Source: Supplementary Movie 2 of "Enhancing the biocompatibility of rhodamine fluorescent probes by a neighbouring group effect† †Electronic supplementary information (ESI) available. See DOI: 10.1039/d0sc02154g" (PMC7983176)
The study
The authors make fluorescent probes by joining rhodamine dyes, in different positional isomers, to small molecules that bind tubulin, DNA or actin. They compare how the probes enter and stain living cultured cells, using several kinds of light microscopy.

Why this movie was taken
It tests the tubulin probe at a very low concentration. A living human fibroblast was stained with 0.06 nM 4-TMR-LTX, a taxane-based tubulin probe (called yellow in the legend, but shown green in this file), and 20 nM 5-SiR-Hoechst, a DNA probe that marks the nucleus (magenta). The probes were not washed out before imaging. It is a single-panel, two-colour Airyscan time-lapse of 60 frames; the printed clock runs from 0 to 241 s, so frames are about 4 s apart. Scale bar 5 µm.

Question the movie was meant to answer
At this very low probe concentration, where in the cell is the tubulin probe signal seen, and how do the tubulin and DNA signals look and behave over about 4 min?

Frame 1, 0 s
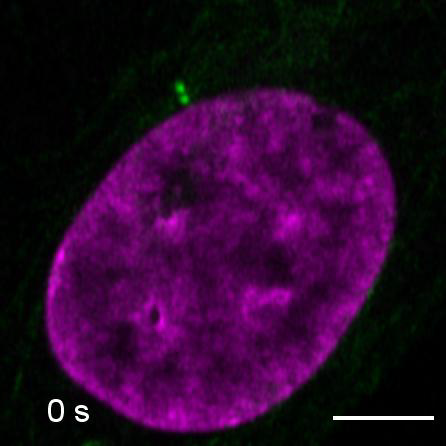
This is a human fibroblast in interphase, seen through its two largest organisers: chromatin in the nucleus and tubulin polymer in the cytoplasm. Microtubules normally grow and shrink at their ends and radiate largely from the centrosome, which holds a pair of centrioles built from unusually stable, densely packed microtubules. A taxane such as LTX binds β-tubulin within polymer, and at high doses it stabilises microtubules. At 0.06 nM there is far too little probe to fill the available sites, so the experiment asks which tubulin structures still collect enough to be seen.

At the start, 4-TMR-LTX is concentrated in two adjoining spots about 0.6 µm apart, with the nearer one only about 0.4 µm from the nuclear edge. Their number, spacing and position suggest the two centrioles, although no centriole marker confirms this. Faint fibres elsewhere in the cytoplasm are probably sparsely labelled microtubules.

5-SiR-Hoechst fills a smooth, oval nucleus with no condensed chromosomes, so the cell is not in mitosis. The DNA is dense along the nuclear rim and in a few internal clumps, consistent with heterochromatin. The DNA-poor areas are probably nucleoli or interchromatin space; one small, sharp hole wrapped in dense chromatin could be a small nucleolus or a fold of the nuclear envelope.

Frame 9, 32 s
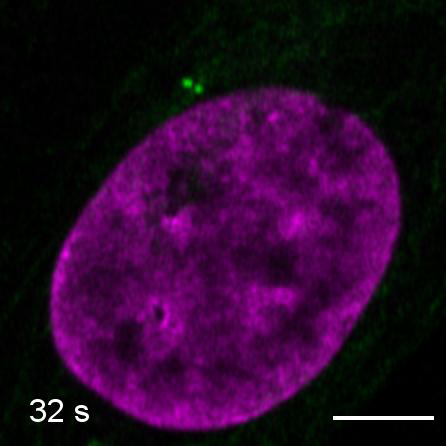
The centrosome, if that is what the tubulin pair is, both pivots and moves off from the nucleus. The two 4-TMR-LTX spots turn by about 40-45°, mostly between 4 and 24 s, from pointing at the nuclear edge to lying obliquely to it. They stay about 0.6 µm apart and both remain bright, so they behave as a linked pair, which strengthens the centriole reading. Their spacing is only a projection, so tilt in depth could be hidden.

The pair's centre also travels about 0.65 µm, along and away from the nuclear edge, so the gap between the nearer spot and the edge grows from about 0.4 to 0.7 µm. The nucleus shifts only about 0.25 µm, mainly after 20 s, so whole-cell or stage drift explains only part of the travel and none of the turn. Microtubule pulling by dynein, which is thought to be the main force that positions centrosomes (PMC7348834), or actomyosin flow could do it; neither is visible here. The surrounding fibres remain faint.

The chromatin keeps its layout, with its main clumps, its DNA-poor regions and the small hole in place; slight changes in texture give no sign of chromatin remodelling.

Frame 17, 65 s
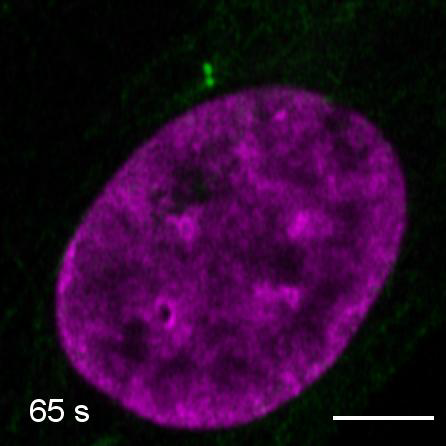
The likely centrosome swings back and travels beside the nucleus, so its earlier turn was one half of a rocking motion. The 4-TMR-LTX pair turns about 55°, with about 30° of this between 40 and 44 s and the rest more slowly until about 61 s, ending with its axis pointing close to straight at the nuclear edge again. It also moves about 0.9 µm along and slightly away from that edge. The nucleus shifts only about 0.3 µm in roughly the same direction, so most of this movement is the pair's own.

The two spots stay roughly 0.6-0.67 µm apart, as tethered centrioles would. Reversal suggests a changing balance of pulling and pushing on the centrosome by microtubules, though the faint fibres are too sparse to test that. The outer spot is longer than it is wide, while its partner is rounder; this could be a centriole barrel seen side-on, and its long axis turns with the pair, which movement during the scan would not explain.

Chromatin layout is unchanged, and the small hole keeps its size and darkness.

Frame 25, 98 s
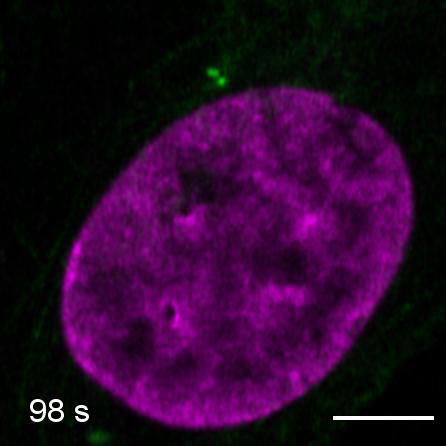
The likely centrosome swings once more, then settles. The 4-TMR-LTX pair turns about 40° between 65 and 85 s, leaving its axis slanted relative to the nuclear edge, and only wavers by 5-10° through 98 s. Its centre moves about 0.4 µm, mostly by about 77 s, while the nucleus drifts steadily about 0.3 µm the same way. Net travel may therefore largely reflect shared cell or stage movement, but the early burst and the turn belong to the pair. A brief imbalance in microtubule forces, then a new balance, would fit.

The spots stay about 0.6 µm apart. The outer one still looks longer than its partner even when the pair is nearly still, which favours a side-on centriole barrel over scan motion.

The nucleus also turns slightly, by about 1°, mainly around 80 s, in the same sense as the pair's travel around it. Cytoplasmic fibres stay faint. The chromatin domains persist; one ringed clump now looks like an arc and a small spot near the upper rim fades, probably from a slightly different optical section.

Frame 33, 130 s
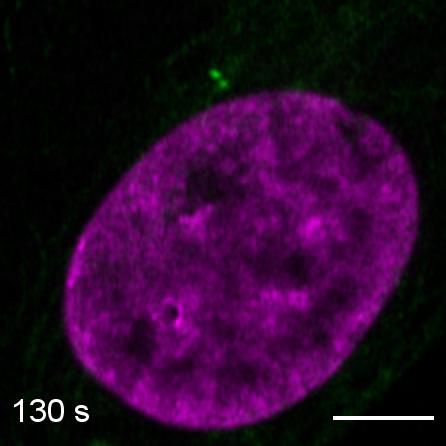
The likely centrosome is quieter now, making a small swing within its usual rocking rather than a sustained reorientation. Between about 98 and 118 s the 4-TMR-LTX pair turns roughly 10-15° so that it points more directly at the nucleus, and by 130 s it has come about halfway back. The spots stay about 0.6 µm apart, again as linked centrioles would. Their centre moves about 0.15-0.2 µm, close to the nucleus in size and broadly in direction, so this travel is probably shared cell or stage drift. Forces on the pair are probably closer to balance.

The nucleus meanwhile turns by about another 1.5-2°, most of it between 114 and 118 s, in the same sense as before. Drift cannot turn it, so cytoskeletal forces probably act on the nucleus as well, although tilt could mimic a small turn.

The outer spot stays longer than the inner one, as a side-on barrel would. The inner spot is dimmer by 130 s, probably from tilt or focus.

A broader, blurred tubulin-probe patch beyond the opposite end of the nucleus moves about 0.4 µm and mostly leaves view; it could be a vesicle holding probe. With free probe still present, the fibres gain no visible label. Chromatin domains persist.

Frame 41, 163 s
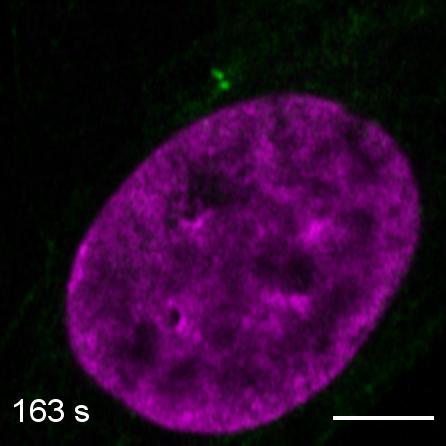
The likely centrosome keeps rocking while staying in place. The 4-TMR-LTX pair turns about 20-25° by roughly 143-147 s, swinging through the line that points at the nucleus, then comes back by about 15° and ends aimed almost straight at the nuclear edge. The spots remain about 0.6 µm apart and their centre shifts only about 0.1 µm, while the nucleus moves about 0.2 µm, largely away from the pair, so the gap between them widens from about 0.85 to 1.0 µm. Rotation without much travel suggests that microtubule or cytoplasmic forces are twisting the pair about a held position that does not simply follow the nuclear edge; probably they fluctuate around a balance, though no motor or anchor is visible.

The inner spot is again about as bright as the outer one, so its earlier dimming was probably tilt or focus rather than loss of probe. The cytoplasmic fibres shift slightly but gain no clear label, so the pair remains the main visible site of probe retention.

Chromatin domains persist. The small hole looks more oval and one clump above it thinner, as a slightly different optical section would give.

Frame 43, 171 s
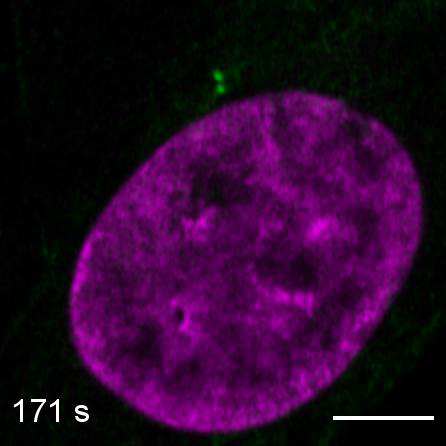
The likely centrosome starts another swing of its rocking, and this time it moves against the nucleus rather than along with it. The 4-TMR-LTX pair turns about 20° in 8 s, nearly all in the second half, sweeping through the line that points straight at the nuclear edge and going past it. The spots stay about 0.6 µm apart and both remain visible, as linked centrioles would.

The pair's centre shifts roughly 0.15 µm while the nucleus moves about 0.2 µm in nearly the opposite direction. Stage drift cannot produce that, so the two organelles slide slightly past each other and the gap between them narrows by about 0.2 µm. Any link between them must be compliant; microtubule pulling or cytoplasmic flow probably supplies the force, but neither can be seen here.

The fibres stay faint. Chromatin domains persist; the small hole and the clump beside a central DNA-poor region change outline a little, most likely because slight nuclear movement or tilt changes the optical section.

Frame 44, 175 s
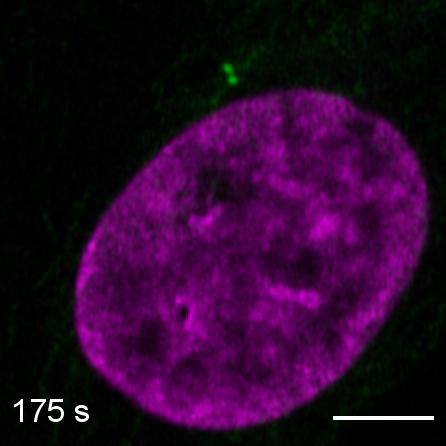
The whole cell changes abruptly between these two frames, and the likely centrosome is carried with it. The 4-TMR-LTX pair moves about 0.7 µm and the nucleus about 0.3 µm in broadly the same direction, each the largest single step so far. The faint fibres on the pair's side of the nucleus appear to move about 0.45 µm the same way, and the fibre pattern everywhere suddenly stops matching the frame before. The fibres and the nucleus change as much as they usually do over several tens of seconds.

This is therefore weak evidence for a sudden pull on the centrosome alone. A jolt of the cell, a focus reset or a pause in recording that the evenly spaced clock does not show could each explain it. Relative to the nucleus the pair ends about 0.4 µm further along and slightly away from its edge, so the gap that had just narrowed opens again. Real sliding is likely, but its speed cannot be trusted.

The pair also swings back about 10-15° to point almost straight at the nucleus, and its spots are still about 0.6 µm apart, as tethered centrioles would be. Faint fibres near the pair may be microtubules radiating from it, but they remain barely labelled. Chromatin domains persist, with small changes in clump outline that suggest a slightly different optical section.

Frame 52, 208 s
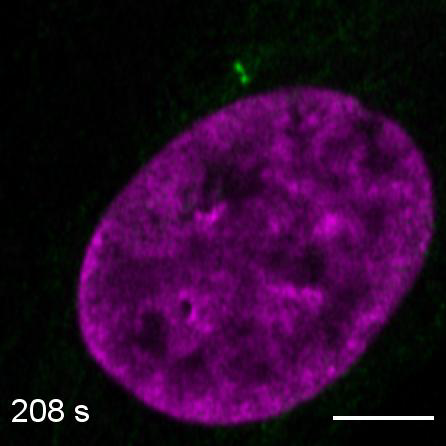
The likely centrosome creeps along the nuclear edge, with only a small wobble of the kind seen before. The 4-TMR-LTX pair rotates roughly 10° away from its 175 s angle, stays near there until about 204 s, then returns by 208 s. Its spots remain about 0.6 µm apart, as expected of linked centrioles. Over 33 s its centre travels about 0.55 µm, about twice as far as the nucleus in broadly the same direction. Shared drift therefore accounts for about half, while the rest brings the pair slightly closer to the nucleus, by about 0.2 µm. A small imbalance of microtubule forces or cytoplasmic flow probably drives this slow slide.

The nucleus turns by roughly another 1° in the sense it has turned before, so slow rotation continues alongside its drift, unless tilt is mimicking it.

By 208 s the cytoplasmic fibres are harder to see. Their signal declines gradually, so bleaching or a small focus change is likelier than microtubule loss. The chromatin pattern is steady through this interval, and the pair remains the clearest site of probe retention.

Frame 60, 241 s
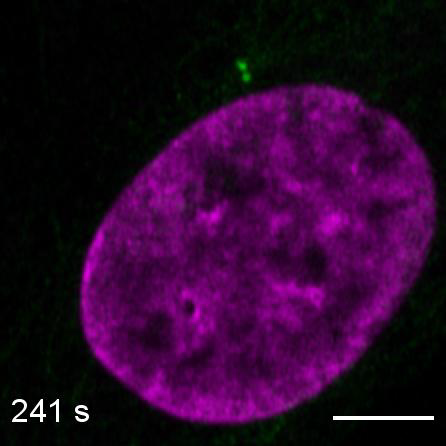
The likely centrosome ends the movie in a quiet phase, holding its place beside the nucleus while still rocking a little. The 4-TMR-LTX pair keeps nearly the same angle until about 224 s, tips by about 10° in the single frame at 228 s, then swings back slightly past its starting angle and points almost straight at the nuclear edge by 241 s. Its spots stay about 0.6 µm apart, and its centre shifts only about 0.15 µm, matching the nucleus. Shared drift can therefore explain the travel, while the rotation probably reflects small fluctuations in microtubule or cytoplasmic forces.

The outer spot is still slightly longer than its partner, as a side-on barrel would be. The fibres remain faint, and the pair stays readily visible with free probe present. Dense, stable centriole microtubules would explain such selective retention, but without a centriole marker the identity remains an inference.

Chromatin keeps its interphase layout, with only slight changes in clump outline, so no large-scale remodelling is visible over these four minutes.

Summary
This interphase human fibroblast probably holds its centrosome beside the nucleus through a compliant attachment, with fluctuating microtubule or cytoplasmic forces rocking it; no motor or anchor is visible. 4-TMR-LTX, which binds tubulin polymer, marks two spots throughout, probably the two centrioles. They stay about 0.6 µm apart (0.56-0.67 µm), as a linked pair would.

The pair turns about 40-45° and moves about 0.65 µm by 32 s, roughly doubling its distance from the nuclear edge. It swings back about 55° and travels another 0.9 µm by 65 s, then turns about 40° by 85 s. Smaller swings follow. Around 171 s the pair and nucleus briefly move in opposite directions. Between 171 and 175 s the pair, nucleus and fibre pattern all change at once, so that step of about 0.7 µm may be a jolt, a focus change or an unrecorded pause rather than a centrosome jump. The pair then slides slowly and ends quietly.

Over 241 s the pair travels about 3.2 µm and the nucleus about 1.9 µm in broadly the same direction, leaving roughly 1.4 µm of relative movement. 5-SiR-Hoechst shows chromatin keeping its interphase layout; small texture changes probably reflect tilt or focus.

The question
The movie answers where the signal is clearly, and what the structure is only partly. At 0.06 nM, the tubulin probe is concentrated in two spots next to the nucleus, visible at 0, 65, 163, 175 and 241 s, while cytoplasmic fibres are barely labelled. The pair rocks and travels (mainly 0-85 s) but remains visible and never separates. Neither pair nor fibres gain label although free probe is present: the pair dims by roughly 15-20% and the fibres by about a quarter, probably through bleaching or focus.

The DNA probe stays in the nucleus, at the rim and in internal clumps; the nucleus drifts without large-scale chromatin change. Centrioles are the likeliest identity. The authors' legend calls this selective centrosome staining, and their Movie 6, with a different taxane probe at 100 nM, shows two similar bright bodies about 0.5 µm apart where microtubules converge. Still, no independent centriole marker is present here. One cell at one dose cannot show why these sites retain probe.

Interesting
The nucleus seems to rotate about 3-4° in the same sense as the pair moves around it, partly in small steps near 80 and 116 s: the outline and internal clumps turn together. Stage drift would not do this, so shared cytoplasmic or LINC-complex forces are possible. Confidence is moderate to low because tilt could mimic some rotation. Three-dimensional tracking with LINC or dynein disruption would test it.

The pair rocks by tens of degrees without losing its spacing, suggesting a firm link between centrioles but a loose link to the nucleus. Confidence is moderate, since depth is unseen. Centrin imaging in three dimensions, rootletin depletion and brief nocodazole treatment would separate linker from microtubule effects.

The outer spot is usually elongated (about 0.47 by 0.34 µm) and its long axis turns with the pair, while its partner is rounder. One centriole seen side-on and one nearer end-on would give this. Confidence is moderate, because the size is close to the resolution limit; super-resolution imaging of both barrels would decide.

